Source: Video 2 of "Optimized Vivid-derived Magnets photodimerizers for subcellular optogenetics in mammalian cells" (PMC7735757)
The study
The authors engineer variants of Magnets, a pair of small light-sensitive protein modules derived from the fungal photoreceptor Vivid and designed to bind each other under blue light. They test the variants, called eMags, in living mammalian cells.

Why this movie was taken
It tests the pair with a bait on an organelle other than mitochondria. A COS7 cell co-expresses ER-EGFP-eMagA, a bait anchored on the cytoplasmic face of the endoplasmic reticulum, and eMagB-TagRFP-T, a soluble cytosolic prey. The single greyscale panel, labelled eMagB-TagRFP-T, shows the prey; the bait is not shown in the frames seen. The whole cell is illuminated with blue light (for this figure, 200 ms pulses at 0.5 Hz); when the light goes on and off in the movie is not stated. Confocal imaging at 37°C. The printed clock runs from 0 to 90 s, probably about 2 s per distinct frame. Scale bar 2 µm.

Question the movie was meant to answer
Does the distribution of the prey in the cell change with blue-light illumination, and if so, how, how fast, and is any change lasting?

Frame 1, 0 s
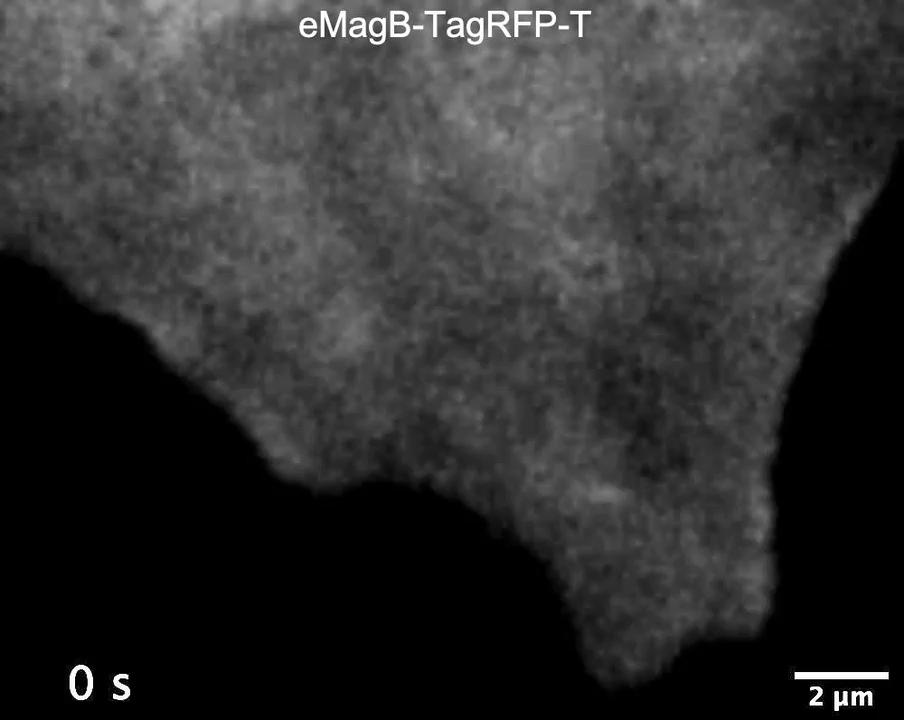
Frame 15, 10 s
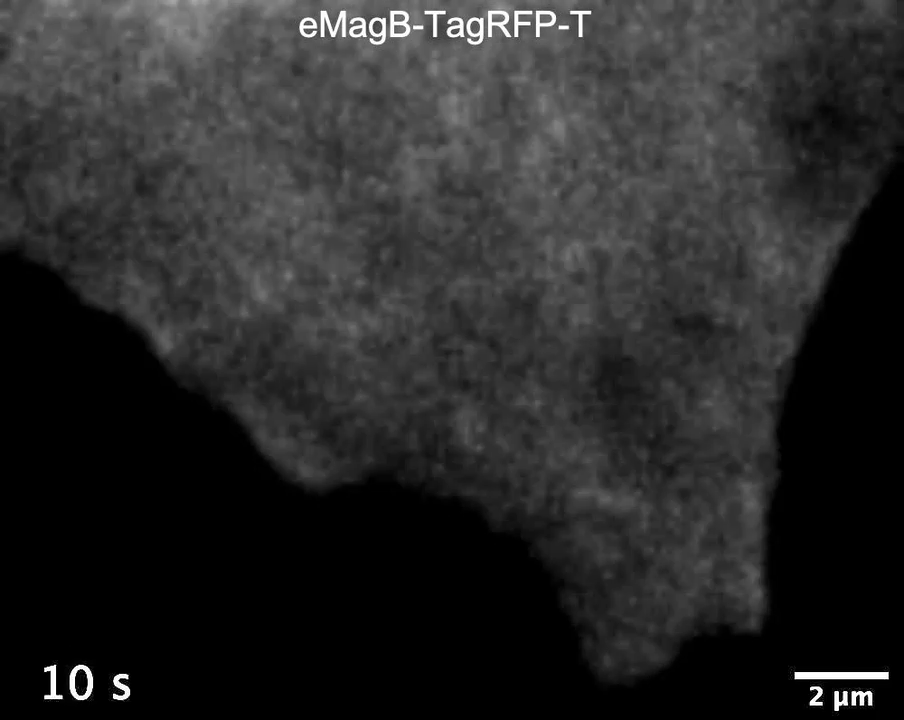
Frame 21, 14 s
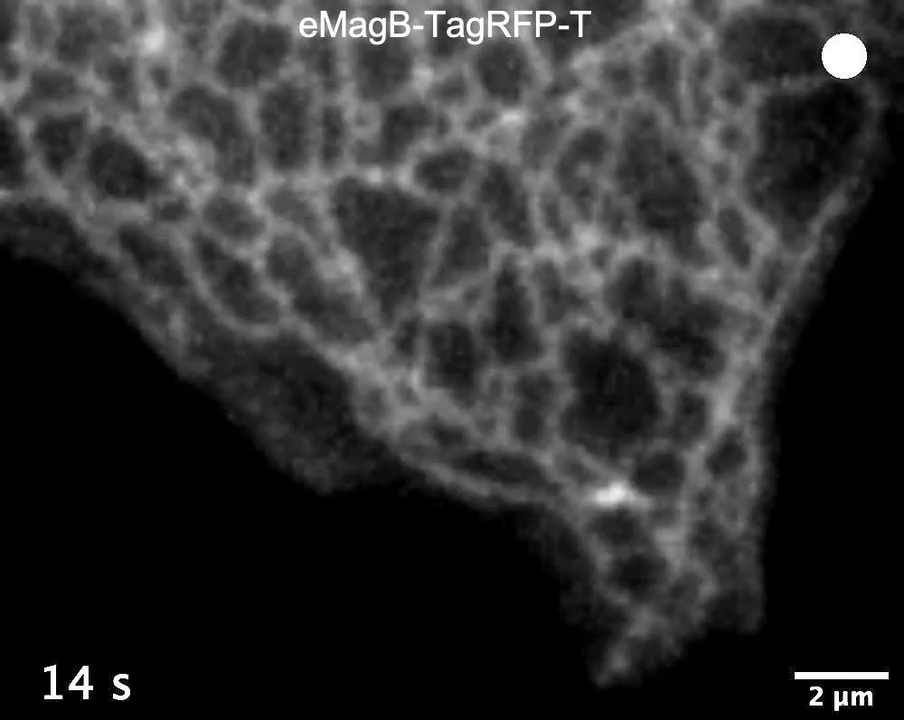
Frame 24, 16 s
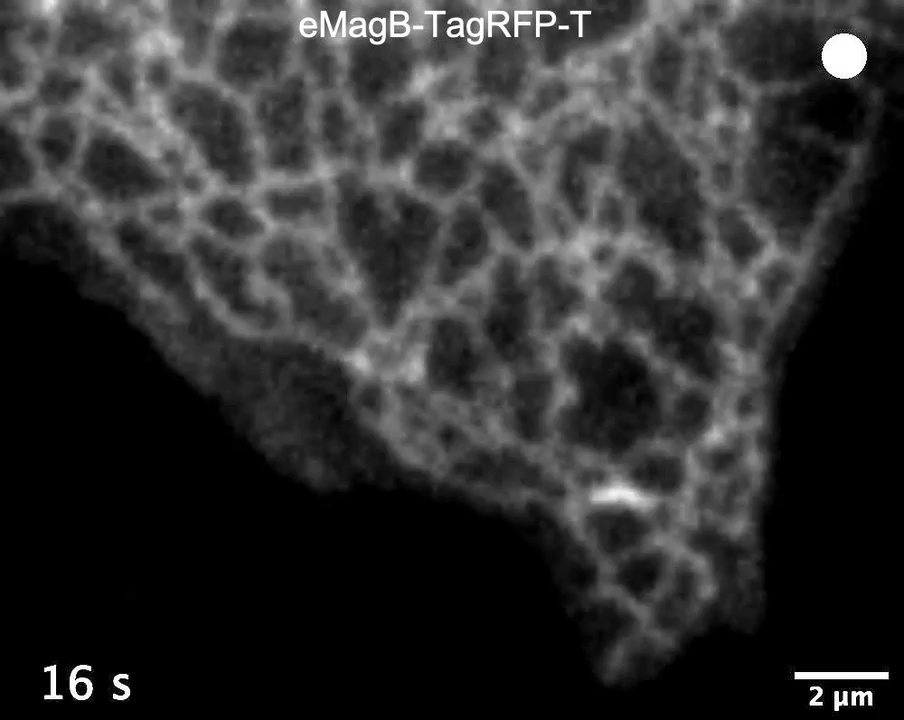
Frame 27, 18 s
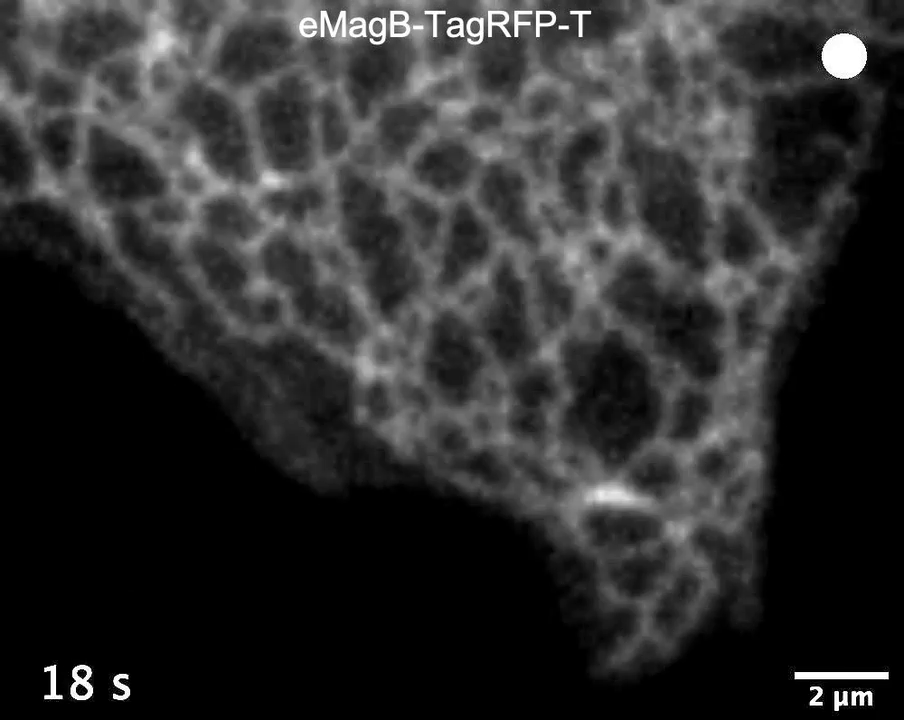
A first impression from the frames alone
A prey-rich bar exists before light and becomes the brightest recruitment site in the field. Seen: a faint streak is present at 0 s at about the place where a very bright, sharp bar about 1 µm long appears with the ER coat at 14 s. It tilts, lengthens and shortens, later bends into a hook, and stays visible after the network is gone. Ordinary ER gathering does not explain it well, because another bright ER spot (36-42 s) came and went within seconds. Inference: it may be a bait-dense ER domain. Overexpressed ER membrane proteins carrying weakly self-associating EGFP are known to stack ER membranes, so a small stacked-ER body would hold many eMagA sites and look like a flexible plate seen edge-on. An aggregate, a membrane fold with more cytosol, or another organelle with mis-sorted bait remain possible.

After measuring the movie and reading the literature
A small ER bar holds the prey longer
In one cell, a single one-micrometre bar that appears to belong to the bait-labelled endoplasmic reticulum was the brightest site of light-recruited protein and still held some of it about 40 seconds after light-off, when the rest of the network had lost nearly all of its own.

What cannot be tested comes first. This is one bar in one cell in one light cycle; the movie shows no bait, no second ER marker, and there is no prey-only control. The bar's identity rests on one still picture, judged by eye.

The bar itself is real. It is the strongest local prey spot in 15 of 15 lit images, about 1 µm long and 0.4 µm wide, and stands 2.2-2.5 times as high as bright ER ridges above gap background. It is neither clipped nor produced by drift. It tilts, shifts about 1 µm at light-off, and bends.

The statement that it exists before light is only weakly supported. A streak at the same place exceeds all random windows in 3 of 7 dark frames and not in 4, and it fades before light-on. Once noise is removed it amounts to about a tenth of the lit excess, not clearly more than the faint 3-7% ER imprint. Leftover recruitment, dark binding or stuck prey could all cause it.

The more interesting part comes after light. The ER pattern fades with a time constant near 10 s. The bar falls at a similar speed at first, then keeps a remainder: 13 of 16 images from 58 to 88 s exceed every random window, and the same patch before light shows nothing comparable. At 58-72 s the bar keeps about 0.31-0.32 of its lit excess, the ER pattern 0.12-0.17, or 0.20-0.24 if no noise is subtracted. Against this, the two differ little at 50-56 s, the bar reaches noise at 90 s, and single bright nodes are too dim to show a 25% remainder, so only the network as a whole is a fair comparison.

Figure 2A supports a bait-rich ER domain: its bait panel shows the same cell with a tapering bright bar joined to tubules, where the prey panel has its brightest spot. The bait excess looks modest and the prey excess stronger. Stacked membrane is inference only. Small mobile stacked ER bodies are known in plants, and the role of GFP pairing is disputed. A folded ER patch, or a patch carrying some aggregated prey, fits too.

No other opened movie shows such a bar (0 of 4), but only video 3 has the same bait and prey; another COS7 cell in a supplement figure lacks one. This is a new case of a known kind, a bait-rich ER patch, with one untested lead: slower release there. Recording bait and prey together, and plotting release rate against bait density over many bars, would settle it.

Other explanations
(1) Prey aggregate or prey sticking on an ER patch, alone or as a second component: about 30%. For: present before light, kept afterwards. Against: brightness rises several-fold at light-on, falls partly after, coincides with bait.
(2) Ordinary crowded ER or small sheet: about 35%, overlapping with the favoured reading. For: bait contrast only modestly above other nodes by eye. Against: one persistent object for 74+ s from light-on, with a kept fraction above the ER pattern.
(3) Membrane fold with more cytosol: under 5% for the lit bar; possible for part of the dark streak.
(4) Another organelle with mis-sorted bait: about 10%; no marker. Against: joined to tubules.
(5) Residual recruitment from earlier light, for the dark streak only: about 40%. For: streak fades; ER pattern correlates 0.05-0.09 with dark frames (null SD 0.025). Against: that imprint barely declines (3-7%), is not resolved above the late floor, and cells were located with 560/30 excitation.
(6) Drift, clipping, repeated frames: excluded. Focus change not excluded.

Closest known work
Nearest opened: PMC8430881, plant HMGR-GFP forms small OSER bodies at ER junctions that move and change shape, also with monomeric GFP. Same: small, mobile, bait-dense ER domain. Differs: plant cells, no recruitment or release.
PMC2737311 (opened): calnexin OSER; fluorescent-protein pairing not required there; lists P450 among OSER-inducing proteins. Differs: large bodies, no optogenetics.
PMC7735757 (opened): same cell, bar pictured, not described.
PMC4557296 (search opening only): dense sites allow rebinding of HP1; principle only.
Snapp 2003, GFP-driven ER stacking: seen only as a citation, not opened.
Left as new: slower prey release at one bait-rich ER bar; nothing found on that in the searches, in the openly licensed literature only.

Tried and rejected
My earlier argument that 36 bright nodes lost their prey while the bar kept it is withdrawn as proof of slower release: a top node keeping 25% would have excess 14, below the noise median 17.8. The network-wide pattern is used instead. The claim of disproportionate binding before light is dropped: bar net fraction is only about 0.10, against an ER imprint of 0.03-0.07 or 0. First tracker lost the bar after 44 s, replaced. First null script failed, rerun. Video 1 late spot rejected as a repeat. Bait-to-prey ratio not computable: figures not readable by script.

